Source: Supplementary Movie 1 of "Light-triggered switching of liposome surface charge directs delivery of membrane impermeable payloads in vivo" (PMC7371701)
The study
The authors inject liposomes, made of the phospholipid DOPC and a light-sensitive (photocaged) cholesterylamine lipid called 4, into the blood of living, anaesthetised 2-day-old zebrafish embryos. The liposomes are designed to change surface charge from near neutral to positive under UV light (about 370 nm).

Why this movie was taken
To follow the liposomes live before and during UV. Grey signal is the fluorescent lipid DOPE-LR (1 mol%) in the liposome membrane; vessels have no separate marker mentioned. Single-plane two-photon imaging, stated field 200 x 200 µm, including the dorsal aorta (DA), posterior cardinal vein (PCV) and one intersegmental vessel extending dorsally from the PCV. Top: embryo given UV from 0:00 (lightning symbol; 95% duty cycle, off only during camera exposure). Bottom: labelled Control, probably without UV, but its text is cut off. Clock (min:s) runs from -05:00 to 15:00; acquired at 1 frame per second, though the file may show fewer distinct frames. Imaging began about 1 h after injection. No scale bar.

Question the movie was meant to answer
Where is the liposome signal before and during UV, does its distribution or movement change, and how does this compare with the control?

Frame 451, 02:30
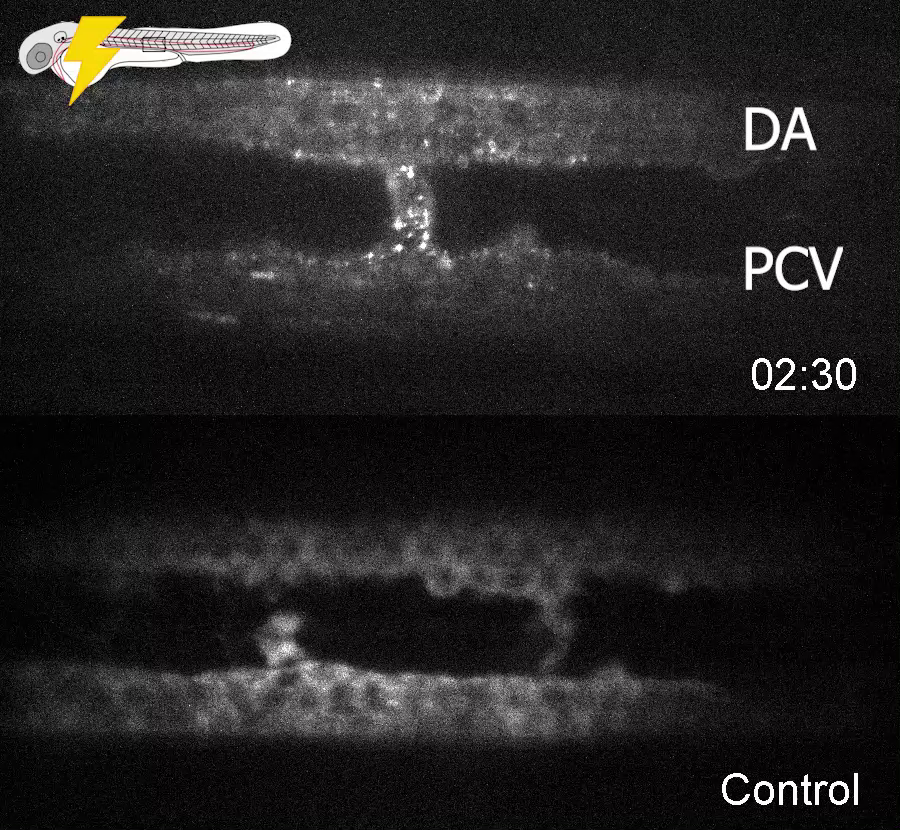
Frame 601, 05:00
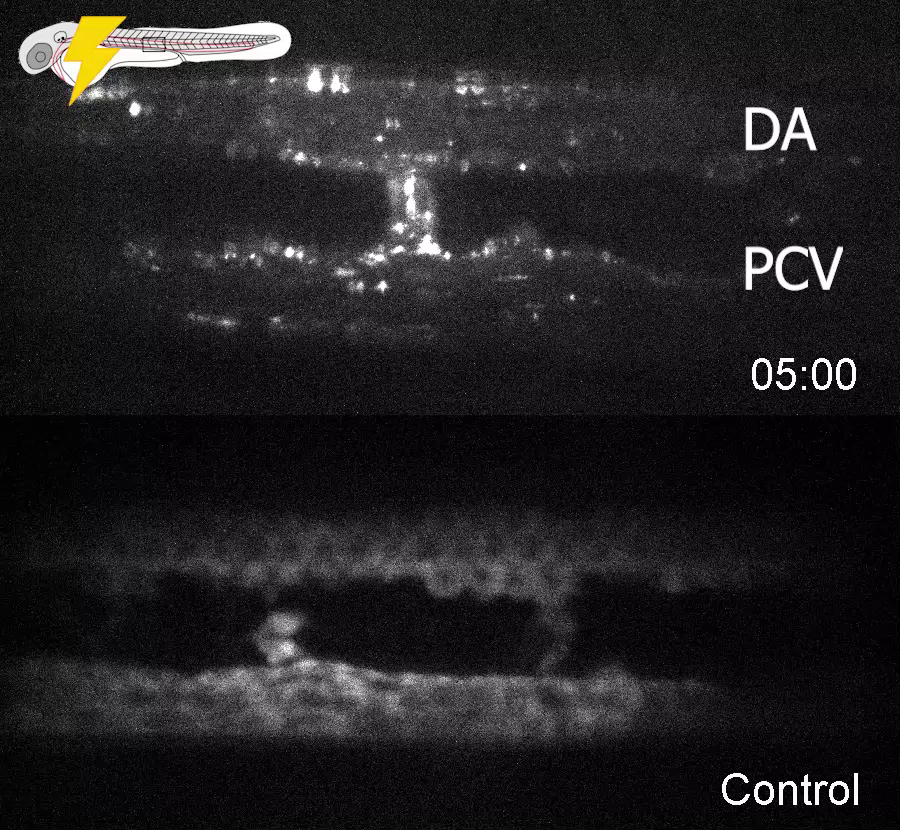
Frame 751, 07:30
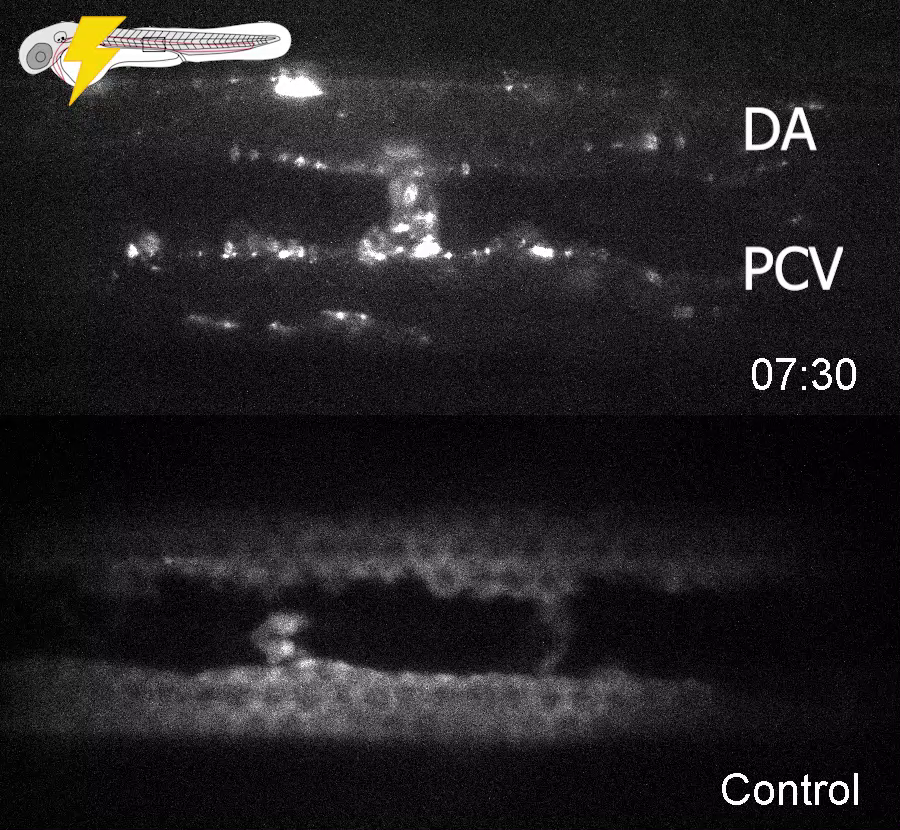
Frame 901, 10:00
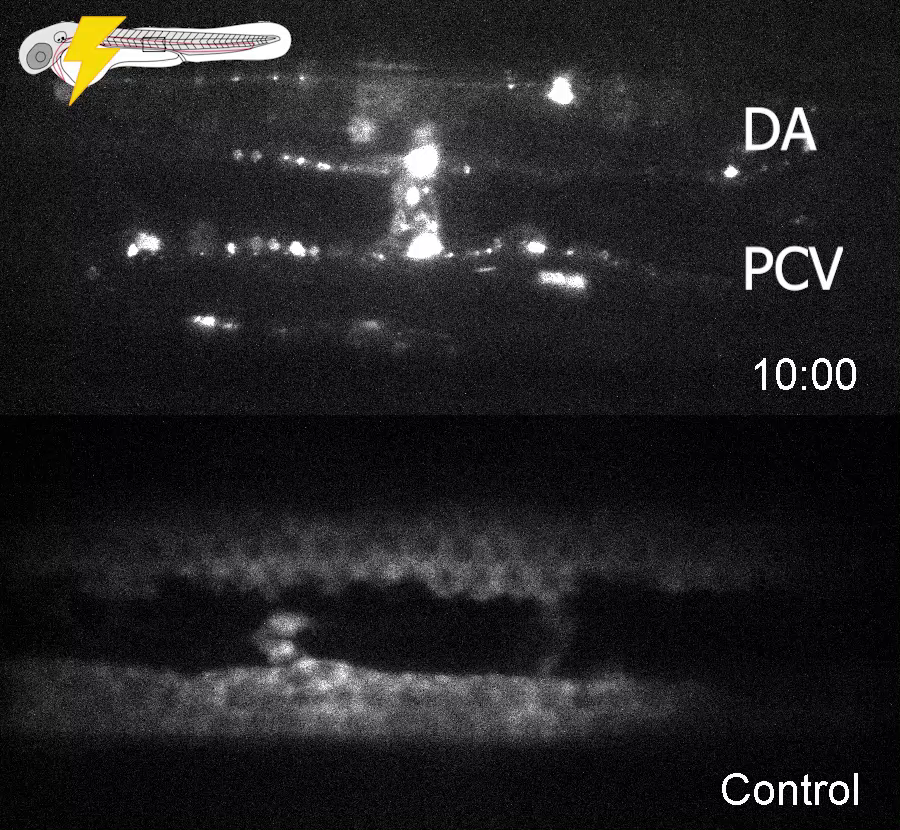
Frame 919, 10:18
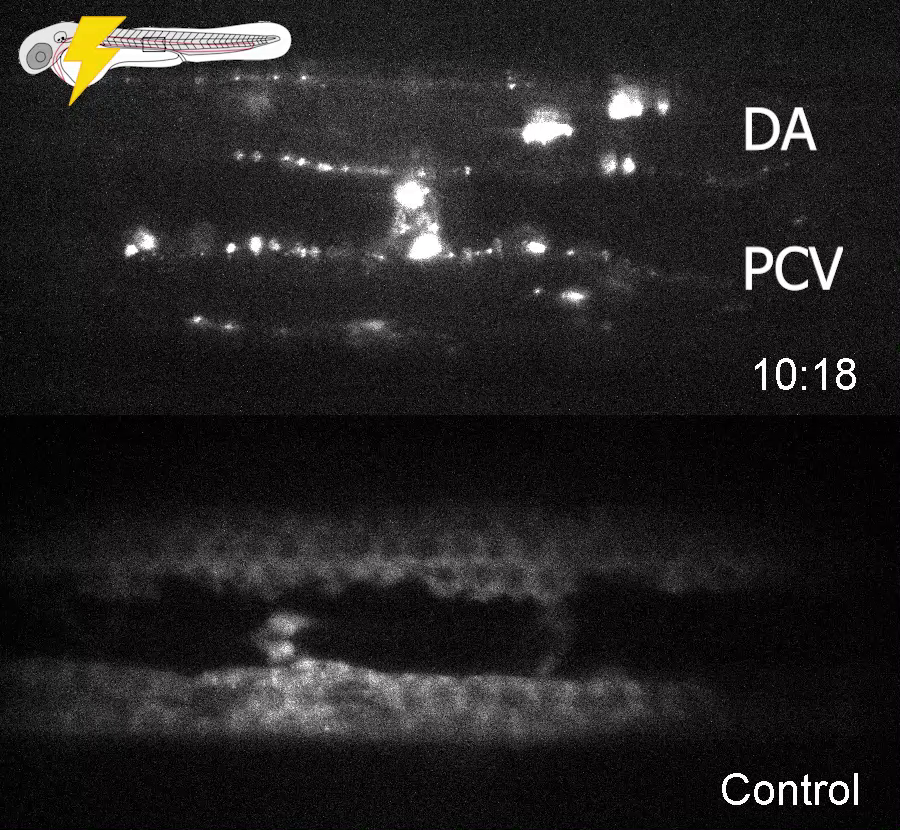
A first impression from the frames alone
The strongest venous deposits sit at branch mouths and recesses. Seen: capture starts at the connecting vessel's venous mouth within the first minute and builds the largest deposit there. The cluster that lodges at 06:42 and stays lies at the base of a small bulge on the vein's dorsal wall, which held plasma before UV. Smooth wall between them carries only small beads. Established: branch mouths and side pockets often have slow or recirculating flow, and veins at this age give off secondary sprouts. Inference: local flow geometry may select the sites, or sprouting endothelium may have a different coat. If so, vessel shape would influence where a charge-switching carrier lands.

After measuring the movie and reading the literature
Late liposome clumps lodge at vein side-pockets
In one fish embryo, after UV made liposomes positively charged, the three largest compact deposits on the vein's upper wall lay where a side vessel joins and at two small outpouchings, the last two built mainly from late-arriving clumps; whether slow flow is the cause was not tested.

What could not be tested comes first. Shear was not measured, no flow-reduced embryo exists, and a proxy for flow found nothing slow at the mouth or bulge. The cause is therefore open. All counts come from one UV embryo.

What is seen: within 30 s of UV, the four strongest static spots are in the side vessel and at its venous mouth. The mouth becomes the largest deposit on the vein wall, mostly on its tailward side. The paper already says that the intersegmental vessel collects the most liposomes and attributes this to slow flow and low shear. Only the emphasis on its outlet is added.

The foot of the tailward bulge behaves differently. Its signal nearly doubles between two sampled frames (55k to 102k, 399 to 402 s) and stays. A formed clump is seen there. The bulge interior gains nothing. The first reader missed a third deposit near the headward edge, slightly larger, which grew in steps. The pre-UV projection in Fig. 5c shows a second dorsal bump at that place. Thus the top 3 of 3 compact dorsal-wall deposits lie at a branch mouth or bump that existed before UV; the next four do not. I added the third landmark after seeing its deposit.

Timing separates the sites. At 5.5-6.5 min the two bumps hold no more than random wall (P=0.34 and 0.46). At 13-15 min they do with a narrow window (P=0.001), less so with a wider one (P=0.08). Lack of early enrichment argues against a stickier sprout surface.

A dwell-time test was added. Of arrivals up to 10 min, 4 of 13 at bumps stayed at least 5 min, against 0 of 11 on smoother wall (P=0.067). Across settings and dwell limits P ranges from 0.009 to 0.38, and several events belong to the same deposit. It leans towards retention at bumps without proving it.

Other evidence against: the headward wall is well beaded, about 160k in all; the projection shows bright patches away from bumps; in Movie 2 two of the four main wall peaks have no visible branch. Chance and macrophages remain possible.

Arrest at bifurcations and in slow flow is known for tumour cells (PMC7928530; PMC8222393). What remains is a small new case: clumps kept at two blind vein outpouchings. A test would map bumps with a vessel marker before UV in many embryos and score clump dwell with normal and reduced flow.

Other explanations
(a) Chance placement of a few large clumps, about 25%. For: 2 bump sites only; P=0.08 with the wide window; dwell P up to 0.38; bright patches elsewhere. Against: top 3 of 3 compact deposits are on landmarks.
(b) Stickier coat on sprouting endothelium, about 10%. For: sprouts leave this vein from about 32-36 hours (PMC8205915). Against: no early enrichment at bumps, bulge interior gains nothing. Not tested with a marker.
(c) Macrophages at the bumps that hold clumps, about 10%. For: the paper reports aggregate uptake by blood-resident macrophages; the headward deposit later has a cell-sized halo. Against: tailward clump arrives ready-made. No cell marker.
(d) Focus or thickness effect, about 5%. For: the headward end of the vein is dim before UV. Against: Fig. 5c projections show the same main sites.

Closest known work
PMC7371701 (source, opened): same low-flow explanation at the level of whole vessels, and clumps in circulation; does not name the mouth or bumps, or separate early adsorption from late lodging. PMC7928530 (opened): nearest for mechanism; simulated tumour cells adhere more at microvascular bifurcations and at low shear, and it cites in vivo cases; differs in particle (cells, simulated). PMC8222393 (opened): flow profiles permissive for arrest of tumour cells in 48 h zebrafish; differs in particle and does not treat venous pockets in the passages read. PMC8205915 (opened): sprouting from this vein, anatomy only. PMC11356079 (abstract only): clots in microfluidic bifurcations. Left as new: in one embryo, liposome clumps, not early adsorption, account for deposits at two blind vein outpouchings.

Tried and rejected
Pixel onset map: false onsets at bright vessel edges as plasma fades; replaced by a drift-corrected spot list. Regional onset times not relied on for the bulge base, where falling plasma also gives onset 0. Flow proxy: did not find slow flow at mouth or bulge. Control spot count: swamped by plasma pattern. Two-landmark shift test: P 0.02-0.25 depending on the point chosen. Dwell test: right direction in all settings but P 0.009-0.38 for bumps alone and events not independent. Searches for liposomes lodging at zebrafish branch mouths: no match.

